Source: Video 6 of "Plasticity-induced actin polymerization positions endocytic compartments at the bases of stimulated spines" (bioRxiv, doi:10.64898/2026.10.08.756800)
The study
The authors use live imaging and single-particle tracking in cultured rat hippocampal neurons to examine where endosomes and lysosomes are and how they move in dendrites when plasticity is induced at single spines. The usual stimulus is uncaging of MNI-glutamate with a 405 nm laser aimed about 1 µm from a spine head, at 0.5 Hz for 2 min.

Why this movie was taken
It is a mock-stimulation control. The laser was applied with the same optical settings, but no MNI-glutamate was in the buffer (label -MNI). Bright puncta are endosomes carrying Rab4-mEmerald, a marker of early/sorting endosomes. tdTomato, a cytosolic fill, was used to identify the dendritic shaft and spines; the white outline is presumably drawn from it. Left panel: before the mock stimulation (Pre); right: the same dendrite after it (Post). The blue circle marks the laser site. Spinning disk confocal, 20 frames per second; each panel has its own clock, running from 0 to about 20 s. The laser exposure itself is not shown. Scale bar 5 µm.

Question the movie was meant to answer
How do Rab4 endosomes move in the dendrite before and after laser exposure without caged glutamate, and does the motion differ between the two?

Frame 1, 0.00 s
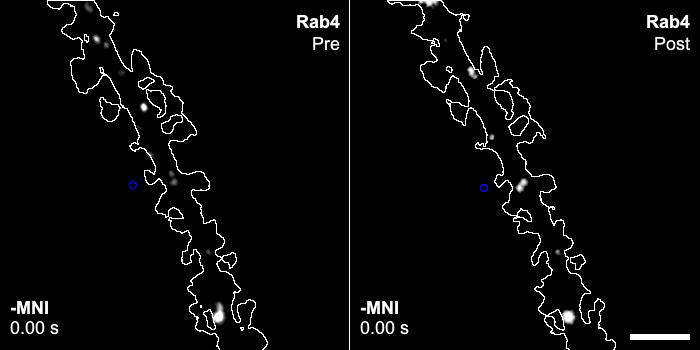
Rab4 endosomes are the early sorting compartments from which internalised cargo, including AMPA receptors in other work, is sent rapidly back to the plasma membrane. In a dendrite they serve many spines from a shared shaft: kinesins and dynein carry them along microtubules of mixed polarity, while actin, myosins and tethering can hold them in place, so a given endosome usually alternates between runs and pauses. Plasticity at one spine might change that balance locally through glutamate receptors and calcium. Here the laser is delivered without caged glutamate, so the movie asks whether light alone, or simply elapsed time, alters the motion.

In both recordings this spiny dendrite holds a sparse set of endosomes, nearly all in the shaft rather than in spine heads. A large bright accumulation sits at the same place in the lower shaft before and after, probably a long-lived stationary endosome or cluster. The smaller ones are arranged differently: after the mock stimulus, a bright pair lies in the shaft near the laser site, where two dim puncta lay before. With endosomes arriving and leaving over minutes, that could be ordinary turnover, and one frame cannot show recruitment or any difference in motion.

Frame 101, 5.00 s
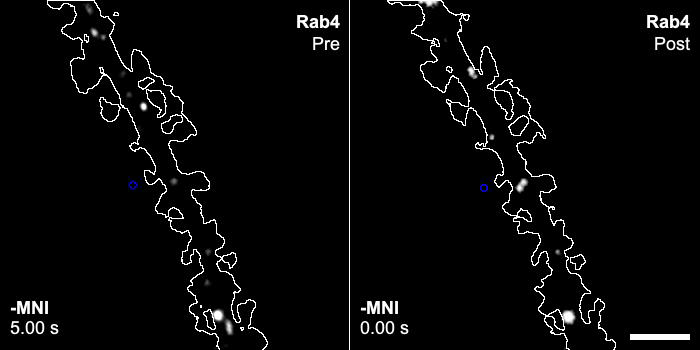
Before any laser exposure, microtubule transport already carries Rab4 endosomes both ways through the shaft beside the future laser site. One of the two dim puncta there leaves at once, runs upshaft at about 3.5 µm/s, slips past the bright parked endosome and stops just beyond it by 2.2 s, about 7.5 µm away. A second endosome, starting about 3 µm upshaft, runs the other way, passes the remaining dim one at about 1.4 s and covers some 6-7 µm by 3.4 s, at 2-3 µm/s. The two cross near 0.6 s. Such speed and direction exclude diffusion and fit kinesin and dynein; on microtubules of mixed polarity either motor could serve either direction.

Near the accumulation, an endosome that had made it look elongated moves about 3.5 µm toward the laser site at 1.4 µm/s. It turns round at about 2.6 s and runs back past the accumulation by 5 s, so one endosome reverses, probably by switching motors or microtubules. The accumulation and several parked shaft endosomes hardly move, suggesting tethering.

The Post recording has not started, so its stillness is not an effect of light.

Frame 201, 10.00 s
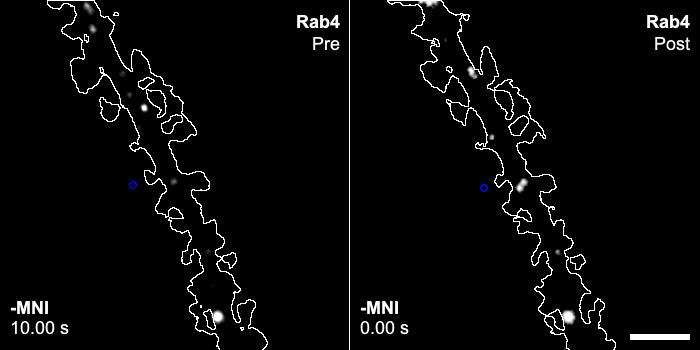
Before any laser exposure, microtubule transport keeps carrying Rab4 endosomes past parked neighbours in the same stretch of shaft. The elongated endosome beyond the large accumulation continues at about 2 µm/s and leaves the field by 6.2 s. The endosome that ran past the laser site follows and reaches the accumulation at about 6 s. A dim endosome emerges on the far side by 6.8 s, most simply the same one, then turns back into the accumulation by about 7.8 s. Faint signal on the near side from 8.4 s fits a completed reversal, but is too weak to identify.

At the upper end, motors break up a resting pair: the dim partner of the bright endosome holds until about 6.2 s, then moves some 2 µm upshaft past it and joins another by 7.4 s. Two endosomes there part from about 9 s, the lower shuttling down and back within a second, and one is leaving the field at 10 s.

The accumulation, the bright shaft endosome and the dim one beside the laser site stay put, consistent with tethering. Between them little bright traffic runs after about 8 s, without any stimulus, so a short quiet spell in Post would not by itself indicate a light effect. The Post recording is still waiting to start.

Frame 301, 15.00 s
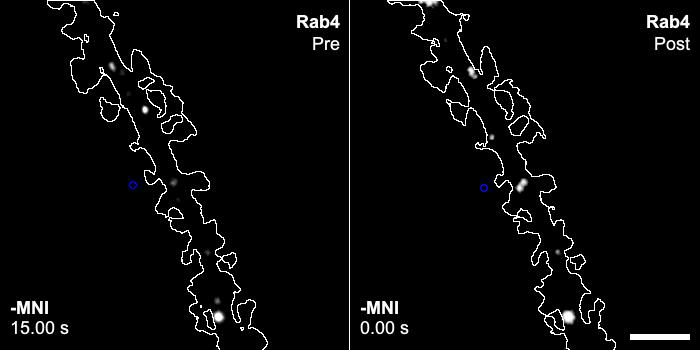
Rab4 transport restarts before any laser exposure, when a parked endosome at the upper end of the dendrite is released. The endosome stays in its cluster until about 13.7 s, then runs roughly 3.7 µm down the shaft toward the laser site by 15 s, averaging about 2.8 µm/s. Its dimmer neighbour stays behind for another half second, then moves the opposite way and is leaving the field by 14.6 s. This suggests that tethering is broken, or a motor engaged, endosome by endosome rather than by a signal shared across the cluster.

Farther down, a faint endosome becomes trackable about 4 µm from the large accumulation at 11.4 s and moves upshaft at roughly 2 µm/s, approaching the laser site by 15 s. Another faint one moves the opposite way into the accumulation by about 13.8 s. A small endosome then shows on its far flank at 14.4-14.6 s and on its near side again at 15 s, most simply the same one passing and turning back, though overlap with that bright signal hides it.

The bright shaft endosome only jitters, and the dim one beside the laser site stays put. Sudden departures are therefore part of the baseline, so a similar one in Post would not by itself imply a light effect. Post has still not started.

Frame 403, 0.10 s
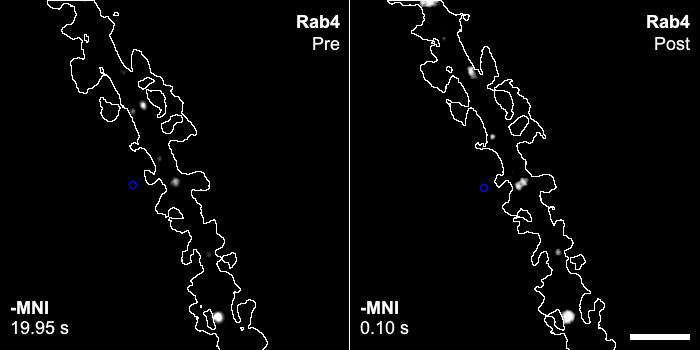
Before any laser exposure, a Rab4 endosome is already delivered to the shaft beside the laser site and stops there. The endosome released from the upper cluster covers about 11 µm in 4.3 s, averaging 2.5 µm/s, and passes the bright parked endosome. By 19.2 s it overlaps the dim stationary one near the laser site and stays through 19.95 s. Tethering, local actin or a microtubule obstacle might halt it; overlap cannot show fusion. As it passes, two dim parked endosomes, one on each side of the bright one, shift up beside it; from 18.0 s a dim one leaves there and follows at about 2 µm/s. A still fainter endosome comes up the shaft the opposite way, passing the laser site at about 15.8 s and crossing the follower near 18.7 s. The laser-site shaft is thus a two-way route at baseline.

Farther down, the dim endosome near the large accumulation moves about 4 µm toward the laser site at 3 µm/s, turns round within a few tenths of a second at about 16.4 s, and runs back past the accumulation to leave by 19.3 s. Such a reversal fits switching between opposing motors or onto an oppositely oriented microtubule.

The Post recording has just begun, too recently to judge motion. The pair beside the laser site there need not reflect light-driven recruitment, since arrival and stopping occur at baseline.

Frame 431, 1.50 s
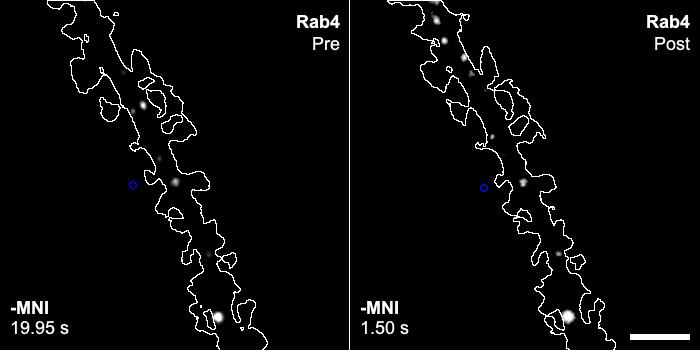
After the mock exposure, motors are still carrying Rab4 endosomes in both directions, so laser light alone has not arrested transport. Two endosomes enter from the upper end of the dendrite; the leader covers about 2.5 µm in 1.1 s, matching the Pre runs. Meanwhile the brighter member of the upper pair, after barely shifting until about 0.8 s, moves roughly 1 µm the opposite way, toward them, leaving its dim partner behind. A very faint endosome near the pair moves about 1 µm toward the laser site, then stops by 1 s. Such opposed runs in one short stretch fit mixed microtubule polarity or opposing motors.

Beside the laser site, one member of the pair departs at once and runs upshaft at about 4 µm/s, fading as it goes. By about 0.8 s a dim punctum rests where that run ends, some 3 µm from the partner, and flickers there afterwards. This is probably the same endosome, parked slightly out of focus, so it neither fused with its partner nor was held at the site. The other member, the dim shaft endosomes and the large accumulation stay put.

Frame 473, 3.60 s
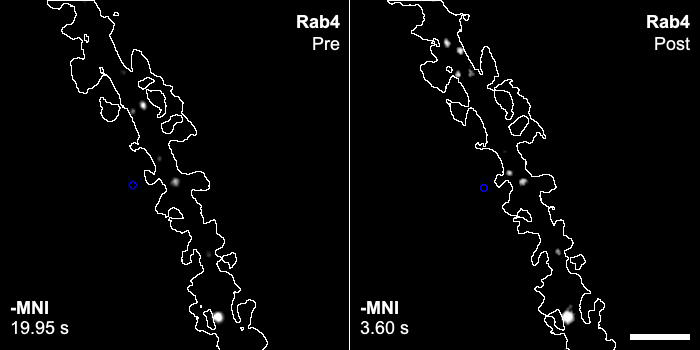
After mock exposure, motors release a parked Rab4 endosome and bring it beside the laser site. The dim shaft endosome just upshaft barely moves until about 2.2 s, runs about 2 µm by 2.9 s (near 3 µm/s), then slows and creeps to within about 1.3 µm of the bright one parked there. The Pre recording showed a similar run and stop at this place, so this arrival needs neither glutamate nor light; a local obstacle or tether could slow endosomes here.

Upshaft, the incoming leader passes the brighter endosome side by side and slows near the dim one, while the brighter one makes only small back-and-forth moves, perhaps a tug-of-war between motors. The follower advances about 2 µm.

Another endosome approaches the large accumulation from its far side by 2.9 s, and faint signal on the near side at 3.6 s suggests it is passing. The accumulation itself stays put.

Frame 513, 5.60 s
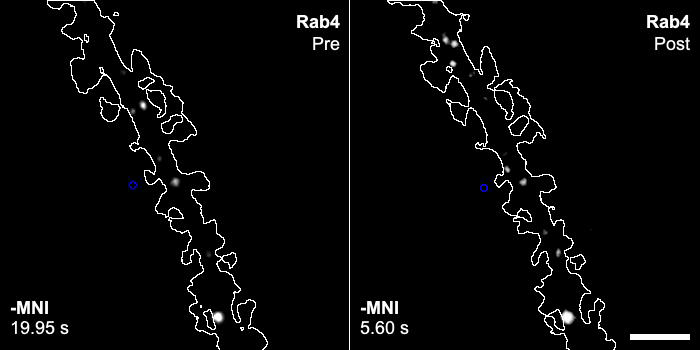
After mock exposure, a Rab4 endosome can still run fast past parked neighbours and then reverse. The one passing the large accumulation emerges at 3.6-3.7 s, overlaps the dim shaft endosome at about 4.6 s and continues toward the laser site, covering about 8 µm in 1.4 s. At nearly 6 µm/s this is faster than any run seen in Pre, where the quickest averaged about 3.5 µm/s. Some 2 µm short of the laser site, at 5.1 s, it turns back without a visible pause and has retreated about 1.7 µm by 5.6 s. A motor switch or change of microtubule could explain the reversal, which resembles those in Pre.

Upshaft, the follower draws against the brighter endosome, and the two stay together for about a second before parting, so contact did not become fusion. The leader waits near the dim endosome, then backs up more than 1 µm after 5.2 s. A faint endosome leaves that dim neighbour toward the laser site, perhaps from an unresolved cluster or by budding.

The new arrival beside the laser site shifts under 0.5 µm, so its run has become a pause.

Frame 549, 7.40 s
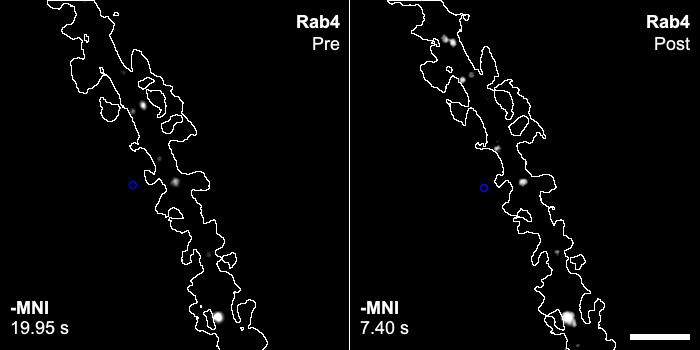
After mock exposure, motors also pull a Rab4 endosome away from the laser site, so arriving there does not commit it to stay. The recent arrival barely moves until 6.2 s, then travels nearly 2 µm back upshaft by 6.6 s and stops again, about 3.5 µm from the laser site, beside the dim punctum already resting there. Its earlier halt was therefore a pause about 3 s long, probably a weak tether or stalled motors. Its bright neighbour stays, so release is again endosome by endosome.

Upshaft, the leader backs into the upper pair by 6.2 s, then reverses and runs about 3 µm to the dim endosome, near 2.7 µm/s. This quick turnaround suggests both motor types are aboard, though switching microtubules would also do.

Downshaft, the endosome that turned back retreats at about 5 µm/s, passes the dim shaft endosome by 5.9 s and reaches the accumulation by 6.8 s. From 7.0 s a bulge sits on the accumulation's far flank and is still there at 7.4 s, most simply the same endosome slipping round it and halting against it. A separate faint endosome lingers beyond.

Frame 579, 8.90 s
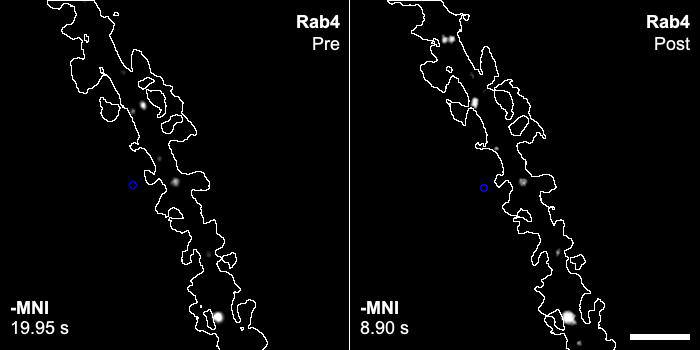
After mock exposure, opposing transport brings two Rab4 endosomes together in the shaft between the upper pair and the laser site. The leader runs about 2 µm past the dim endosome by 7.9 s, near 4 µm/s, then halts abruptly. Meanwhile one of the two endosomes paused about 3.5 µm upshaft of the laser site departs by 7.6 s and covers about 1.6 µm upshaft by 7.9 s. It starts dim and brightens several-fold within half a second, while the one left in place keeps roughly the recent arrival's brightness. The mover is therefore probably the dim endosome that had rested there since the start, rising into focus as motors re-engage it. It then slows to roughly 1.5 µm/s and closes on the stationary leader until they overlap at 8.9 s. Slowing on approach might reflect drag or a shared tether; overlap again cannot show fusion.

The bulge stays on the accumulation's far flank. The faint endosome beyond comes up to touch it at about 8 s, then moves off again after 8.4 s. The bright endosome beside the laser site stays put, so traffic remains mixed, as in Pre.

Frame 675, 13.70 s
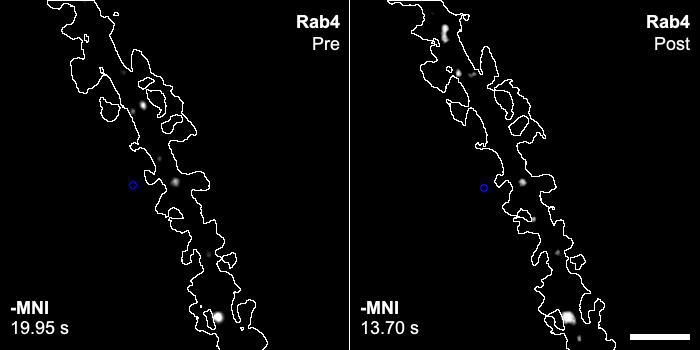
After mock exposure, motors carry a Rab4 endosome straight past the laser site, so this stretch is neither a trap nor a barrier. The endosome left about 3.5 µm upshaft stays put until about 10.8 s, then starts down the shaft, passes the bright parked one between 12.1 and 12.9 s and continues toward the large accumulation. It averages about 2 µm/s, as in Pre, and the parked one does not follow. A local obstacle is therefore unlikely to explain the earlier stops; tethers or motor state specific to each endosome fit better.

The two endosomes that overlapped at 8.9 s separate by 9.1 s, so they had not fused. Both head upshaft: one reaches the upper cluster by 10 s, and from 10.4 s a fainter one leaves that cluster in the same direction and exits by 10.8 s, either the same one passing through or another released. The other slows, runs about 2.4 µm back down by 11.3 s, pauses, then climbs again. Repeated reversals suggest opposing motors, or switching between microtubules. Another endosome enters above the cluster at about 12.6 s and reaches it, since the cluster is elongated at 13.7 s. The bulge on the accumulation's flank persists, so that endosome seems to have docked there.

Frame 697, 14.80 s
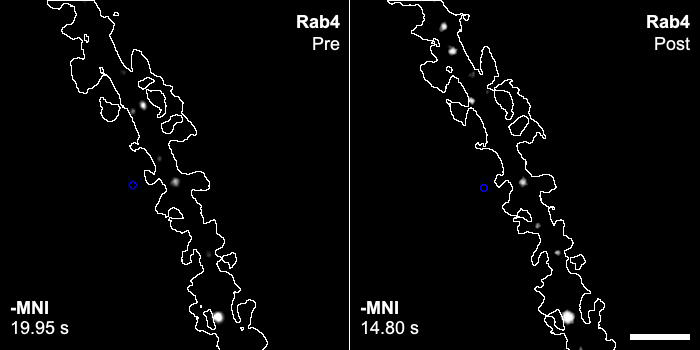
After mock exposure, motors launch endosomes toward the laser site again from the upper shaft, while the one that had just passed that site stalls. An endosome beside the dim upshaft one holds until about 14.0 s, then runs roughly 2.5 µm down the shaft by 14.8 s. It nears 4 µm/s mid-run and slows at the end, consistent with motor-driven microtubule transport meeting drag or an opposing motor. In the upper cluster, two endosomes part from about 14.2 s: one stays, the other moves about 1 µm in the same direction. The elongation at 13.7 s was therefore apposition, not completed fusion, and release is again selective.

The endosome that passed the laser site creeps another 0.6 µm, then stops by 14.2 s, almost 4 µm beyond the parked one. Pausing is thus not particular to the laser site. Faint signal leaving the dim upshaft endosome may be another separation, but is near the detection limit. Beyond the accumulation, the endosome there moves about 1 µm farther away, nearly leaving the field.

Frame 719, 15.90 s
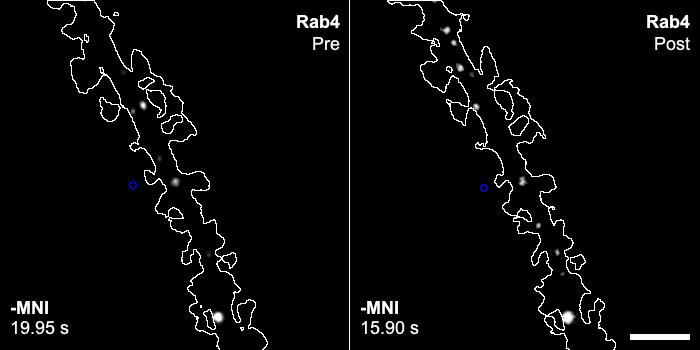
After mock exposure, what looked like a single bright endosome near the upper cluster comes apart, and its two parts move in opposite directions. It elongates at 15.0 s. The lower part moves about 1 µm down the shaft by 15.4 s, then creeps; its partner holds until then and backs about 0.5 µm toward the cluster, leaving them roughly 2 µm apart. The pair may be two endosomes that had lain together, as others here have, or one divided by motor pulling; resolution cannot decide. So the endosome I described leaving the cluster may already have been two.

The endosome that ran toward the laser site has slowed to a creep of about 0.7 µm. Farther down, motors have pulled an endosome off the large accumulation. The bulge on its far flank, present since 7.0 s, disappears at about 14.6 s as a small endosome emerges on the near side, and this runs upshaft until it stalls at 15.4 s, some 3 µm away. Most simply, one endosome docked for over 7 s and was then released. The bright endosome beside the laser site looks two-lobed at 15.9 s, hinting that it is also a cluster, but it stays put.

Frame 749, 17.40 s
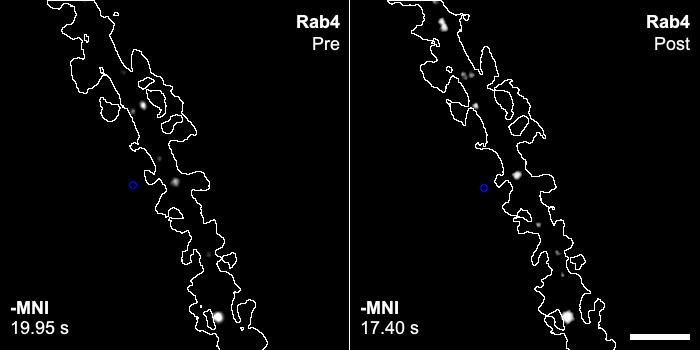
After mock exposure, the bright Rab4 endosome parked beside the laser site begins to move slowly. Its two lobes close into a compact spot by 16.2 s, and from about 16.4 s it creeps roughly 0.6 µm upshaft. The direction is steady, but the speed of about 0.6 µm/s is well below the 2-4 µm/s runs, so motors are probably pulling against a tether or dense actin. Calling it parked now holds only until about 16.4 s. Its path follows the shaft rather than entering a spine.

Near the upper cluster, the endosome backing upshaft meets one there by 16.2 s. They creep together almost 1 µm farther but look two-lobed again by 17.2 s, so they have not fused. The part left behind moves another 0.5 µm down and dims abruptly, becoming faint, separate puncta; defocus or division into smaller compartments could explain this. The other shaft endosomes and the large accumulation stay put.

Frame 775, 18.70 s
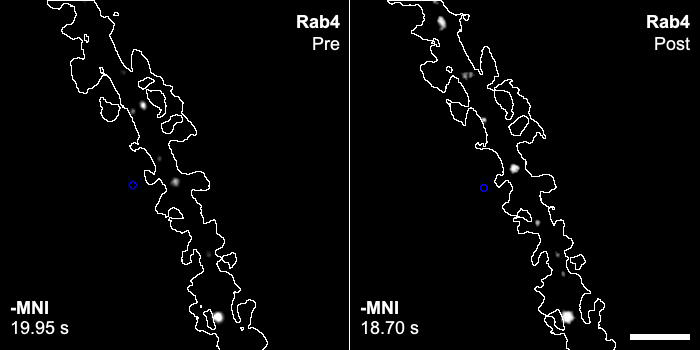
Motors are now drawing two Rab4 endosomes toward each other from opposite sides of the stretch just upshaft of the laser site, both slowly. The bright one beside the site continues about 0.5 µm upshaft by 18.0 s, then almost stalls. Its slow advance lasts under 2 s in all and never becomes a run, so motors may be working against a tether that still holds.

The endosome about 7 µm upshaft of it, nearly still before, follows the shaft edge down toward the site. It covers about 1.4 µm in uneven steps, faster than 1 µm/s before 17.8 s and after 18.2 s but slower between, as if meeting drag or opposing motors. These opposite directions argue against whole-dendrite drift or a common pull toward the laser site.

The faint puncta near the upper cluster keep changing outline without dispersing, so their dimming was not momentary, though defocus or division remains possible. The two-lobed upper pair draws together, and the large accumulation stays put.

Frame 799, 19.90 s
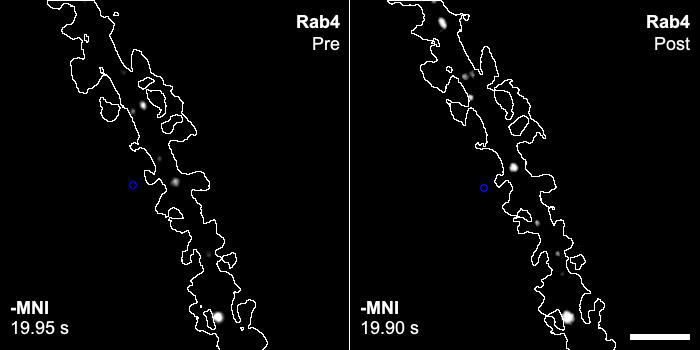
Motors reverse the endosome that had been creeping toward the laser site and carry it back up the shaft, past where it started. It holds still until about 19.3 s, then covers roughly 2.2 µm by 19.9 s, averaging near 3.6 µm/s and fastest just after release. A stall followed by a fast run the other way suggests opposing motors on one endosome, or a switch onto an oppositely oriented microtubule. Its approach to the site was therefore no lasting recruitment. The bright endosome beside the site has stopped again, and the large accumulation remains parked.

As the recording ends, Rab4 endosomes after the mock exposure still show the Pre repertoire: long pauses, selective release, runs of mostly 2-4 µm/s both ways, and reversals. By automatic tracking they spend about 14% of tracked time moving faster than 1 µm/s, against 12% in Pre. None is seen entering and staying in a spine near the laser site. Light alone thus neither arrests transport nor visibly traps endosomes there. Post offered more reversals and one much faster excursion, near 6 µm/s, but with so few endosomes in one dendrite, a modest change in motion cannot be ruled out.

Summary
Rab4 endosomes in this dendrite alternate between parking, probably on tethers or actin, and motor-driven runs along microtubules. Before mock stimulation, endosomes ran both ways past the laser site within 2.2 s, at 2-3.5 µm/s, passed the parked accumulation in the lower shaft and reversed near it (2.6 and 16.4 s). At 13.7 s one left the upper cluster, then stopped beside the laser site by 19.2 s.

After the mock exposure, one of a pair beside the site left at once, and endosomes were moving both ways within 1.5 s. One reached the laser-site neighbourhood at 2.2-2.9 s, left upshaft at 6.2 s, then ran straight past the site between 12.1 and 12.9 s. Another ran 8 µm at nearly 6 µm/s, turned back at 5.1 s, apparently docked on the accumulation from 7.0 s and was released at 14.6 s. Endosomes met and separated (8.9-9.1 s), reversed repeatedly and broke out of clusters one at a time (14-15.4 s). From 16.4 s the bright endosome beside the laser site crept just over 1 µm upshaft, then stopped. At 19.3 s another reversed and ran upshaft at about 3.6 µm/s. The lower accumulation stayed parked throughout both recordings.

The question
Largely, for this dendrite. Before and after light without caged glutamate, Rab4 endosomes show the same kinds of motion: long pauses, selective release, bidirectional runs and reversals. They spent about 12% of tracked time moving faster than 1 µm/s in Pre and 14% in Post. The same measure in the study's Rab4 movie with glutamate uncaging falls from about half to 2%, so a loss of that size would have been seen here. Light did not visibly arrest transport or trap endosomes: near the laser site, they arrived (Post 2.2-2.9 s), left (0.2-0.7 and 6.2-6.6 s) and passed (12.1-12.9 s), and none was seen entering and staying in a spine. Post had more reversals and one faster excursion. Dim parked endosomes also look brighter in Post, so faint traffic is easier to follow there. With few endosomes, one dendrite and the exposure interval unseen, a modest difference cannot be excluded.

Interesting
1. Stationary endosomes occupy nearly the same shaft positions in both recordings: the accumulation, a dim endosome upshaft of it, one beside the laser site and a dim one near the upper cluster. These may be lasting docking sites; actin patches at spine bases position dendritic lysosomes in other work (PMC6669925). I am fairly sure of the positions, unsure that the endosomes are the same. Photoconverting parked endosomes, imaging for longer with an actin, ER or microtubule label, and depolymerising actin would test this.

2. Endosomes overlap or travel together, then separate (Post 4-5.6, 8.9-9.1 and 14.2-15.4 s), and one seems to dock on the accumulation for over 7 s before release (7.0-14.6 s). Contact may allow tethering or brief cargo exchange without full fusion. The separations are clear; exchange is a guess. Super-resolution imaging with two-colour cargo would test it.

3. Single endosomes reverse after short stalls or none, in Pre (2.6 and 16.4 s) and Post (5.1, 6.2 and 19.3 s), suggesting opposing motors aboard or switching between microtubules. The reversals are fairly certain, the mechanism is not. Acute dynein or kinesin inhibition with microtubule-orientation imaging would separate them.

